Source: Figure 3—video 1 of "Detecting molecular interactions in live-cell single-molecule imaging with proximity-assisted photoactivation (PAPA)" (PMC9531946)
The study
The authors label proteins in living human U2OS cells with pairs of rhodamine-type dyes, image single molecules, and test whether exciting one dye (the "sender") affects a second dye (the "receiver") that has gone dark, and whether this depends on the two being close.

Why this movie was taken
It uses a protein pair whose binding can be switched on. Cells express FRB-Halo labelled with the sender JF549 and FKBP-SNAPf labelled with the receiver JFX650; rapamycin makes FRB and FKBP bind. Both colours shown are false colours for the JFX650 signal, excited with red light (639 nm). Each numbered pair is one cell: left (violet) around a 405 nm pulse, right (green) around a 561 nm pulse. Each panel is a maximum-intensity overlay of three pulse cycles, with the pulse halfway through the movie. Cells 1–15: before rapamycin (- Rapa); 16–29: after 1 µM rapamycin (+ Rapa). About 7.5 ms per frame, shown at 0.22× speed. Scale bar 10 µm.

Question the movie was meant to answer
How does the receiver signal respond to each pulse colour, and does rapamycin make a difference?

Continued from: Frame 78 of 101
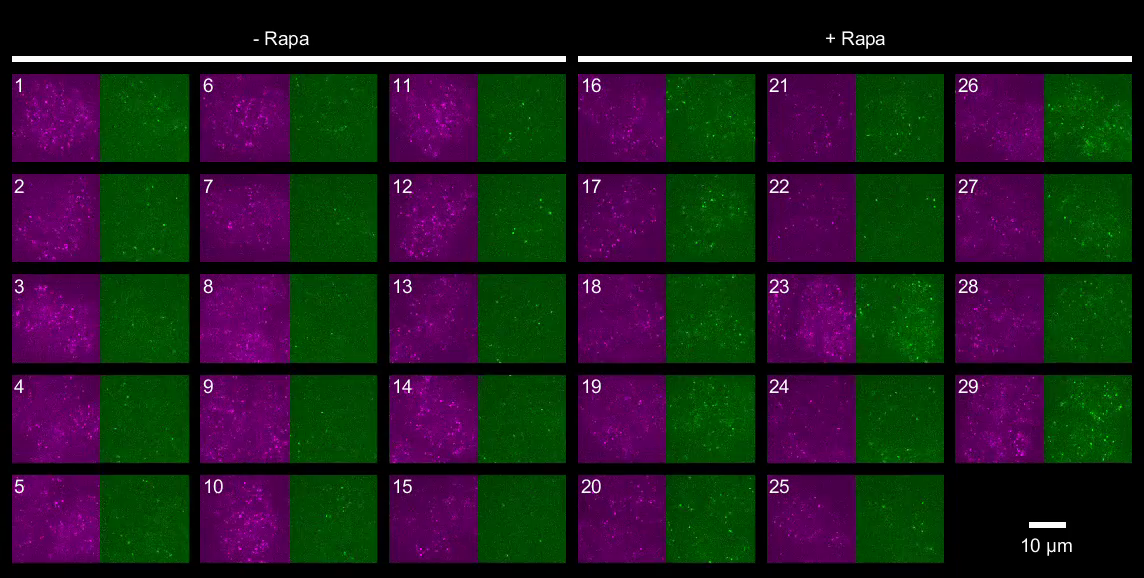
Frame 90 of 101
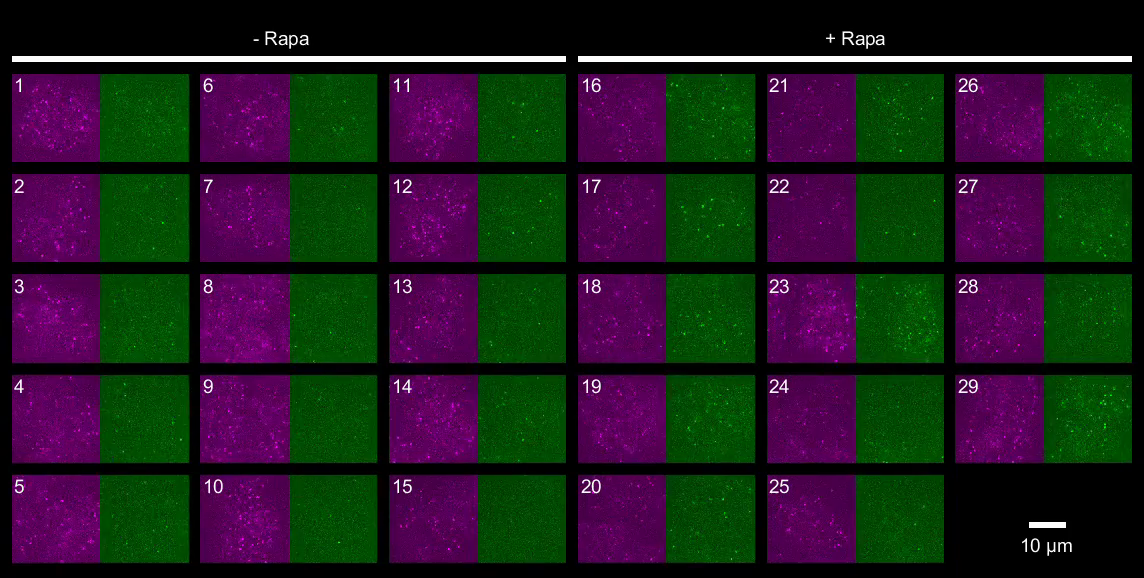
The woken receivers are still draining toward rest about 285 ms after the pulses, but neither route's effect has fully run out. Violet-woken FKBP has thinned in cells such as 3, 9 and 10, yet it remains above the sparse pre-pulse level in every cell, with or without rapamycin. Among green-woken cells, 23, 26 and 29 are dimmer but still richer than cells without the drug. Cell 17 regained several bright points soon after 600 ms and then lost part of that gain, and cell 12, without rapamycin, rose briefly too. With so few molecules left, recovery of a handful, or their drift through focus, could produce such bumps; neither is a second response shared across cells.

In cell 3, a small cluster of violet-woken receivers holds its place near one edge through this whole interval, almost 100 ms, while dimming. Freely diffusing FKBP should disperse faster, so some molecules are probably confined or bound there, perhaps without FRB, since no rapamycin is present. Loss in place fits darkening or bleaching better than escape.

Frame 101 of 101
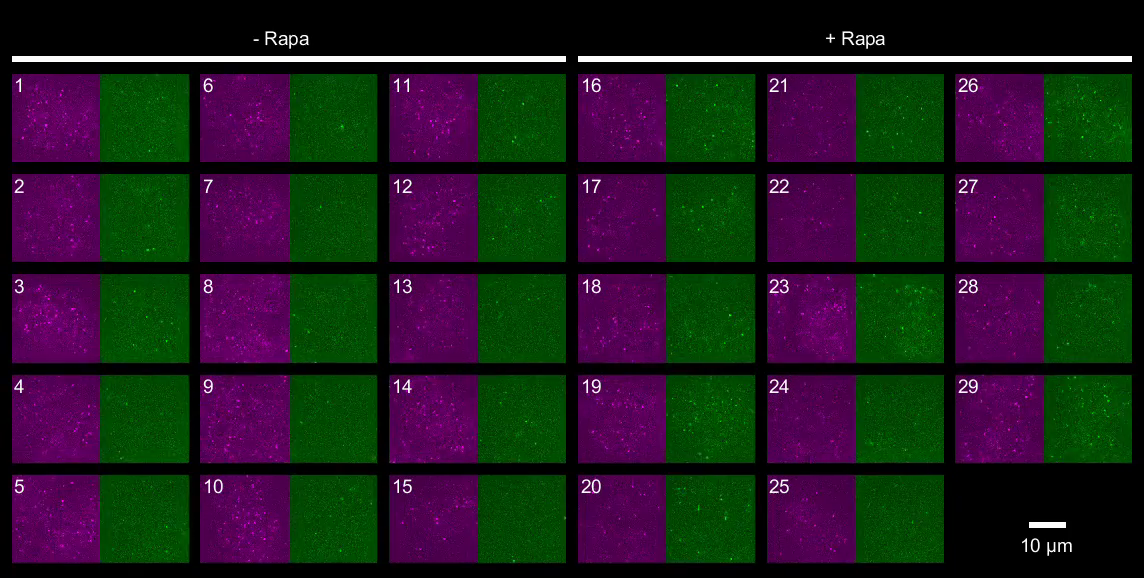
The woken receivers are still returning to rest as the movie ends, about 370 ms after the pulses, with roughly a quarter to a third of the added signal left in violet-woken cells and in green-woken cells given rapamycin. Violet-woken FKBP stays above its pre-pulse level in every cell, including those that have thinned most, such as 22. Green-woken receivers have dimmed in 19, 23, 26 and 29, yet these still clearly exceed cells without rapamycin, most of which are back near rest; cells 22, 24 and 25 are nearly back too. If the three overlaid cycles ran back to back, the sparse baseline means these leftovers must go dark, bleach or leave focus before the next pulse.

In cell 6, without rapamycin, one bright point stays within about half a micrometre after green light through this interval, probably a slow or bound molecule that does not need FRB to hold it.

Overall, violet wakes receivers with or without a partner, whereas green wakes many mainly when rapamycin can bring FRB's sender beside FKBP, and only a few otherwise. The movie supports proximity-dependent reactivation, but variable labelling probably contributes to the uneven response, and the mechanism of transfer remains unseen.

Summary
U2OS cells express FRB-Halo carrying the sender JF549 and FKBP-SNAPf carrying the receiver JFX650; rapamycin holds the two proteins together. For the first 375 ms, only a few receivers shine in each cell, with or without rapamycin. They come and go without a lasting trend, while most of the FKBP-bound dye is probably dark. At about 380 ms the pulses arrive, and the flash of the green pulse is probably mostly leaked sender emission. By about 390 ms, violet light has woken many receivers in nearly all cells. Green light wakes a modest number in nearly all cells without rapamycin and many more in most cells given it, as expected if excited JF549 acts on a receiver held beside it. The woken receivers then fade, the violet-woken signal halving in roughly 180 ms and the green-woken signal with rapamycin in roughly 145 ms, probably through return to the dark state, bleaching and diffusion out of focus. At about 750 ms, every cell still holds more violet-woken signal than at rest, and most rapamycin-treated cells still hold more green-woken signal.

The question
Violet light raises the receiver signal sharply with or without rapamycin. Green light raises the number of visible points about fourfold without rapamycin and about tenfold with it. Relative to its own violet response, each rapamycin-treated cell brightens more after green (about 0.26–0.97) than any untreated cell (0.02–0.14); this ratio allows for differences in receiver amount. Frames 1 and 40 give the sparse baseline, frame 53 shows the contrast most clearly, and frames 69 and 101 show it persisting as it shrinks. Cells 17, 18, 19, 23, 26 and 29 respond most to green; 22 and 25 respond least among treated cells.

The movie answers the question clearly in direction, but only partly in size and cause. Overlaying three cycles and crowding make point counts approximate, labelling varies, and no sender-free control is shown. Cell 7, which gave the dimmest green flash, is the nearest thing to one: violet wakes it normally, green hardly at all. Proximity-dependent reactivation is supported, but its mechanism is not seen.

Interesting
1. The violet response is weaker with rapamycin, by about two fifths in added signal at frame 53, although green wakes more receivers there. Less receiver labelling or earlier bleaching is likely; an effect of binding is possible. The diffuse glow during the violet pulse is, by contrast, somewhat stronger with rapamycin. If it includes sender emission, these cells may also carry more sender, which would exaggerate rapamycin's effect. Sender is unlikely to explain it all: cells 1 and 4 glow about as strongly as 17 and 18, yet respond far less to green. I am confident of the difference, unsure of its cause. Tracking the same cells before and after rapamycin or vehicle would test it.

2. In several cells without rapamycin, such as 1, 11 and 12, violet-woken FKBP fills rounded areas roughly 13–19 µm across, close to nuclear size, within fields only about 24 µm wide. FKBP-SNAPf, small enough to pass nuclear pores, may be plentiful there. I am moderately sure; averaged over all cells the signal peaks at the field centre, so illumination or framing contributes. A DNA stain would test it, and would show whether complexes form equally in nucleus and cytoplasm.

3. Some receivers stay near one place without rapamycin, as in cells 3 and 6, and before any pulse in cell 22, where one point holds within about 0.3 µm for about 140 ms. They may be bound to a structure or be dye stuck nonspecifically. I am fairly sure they stay put, unsure why, because overlaid cycles can still mimic persistence. Tracking single cycles, with dye-only cells as controls, would separate these.

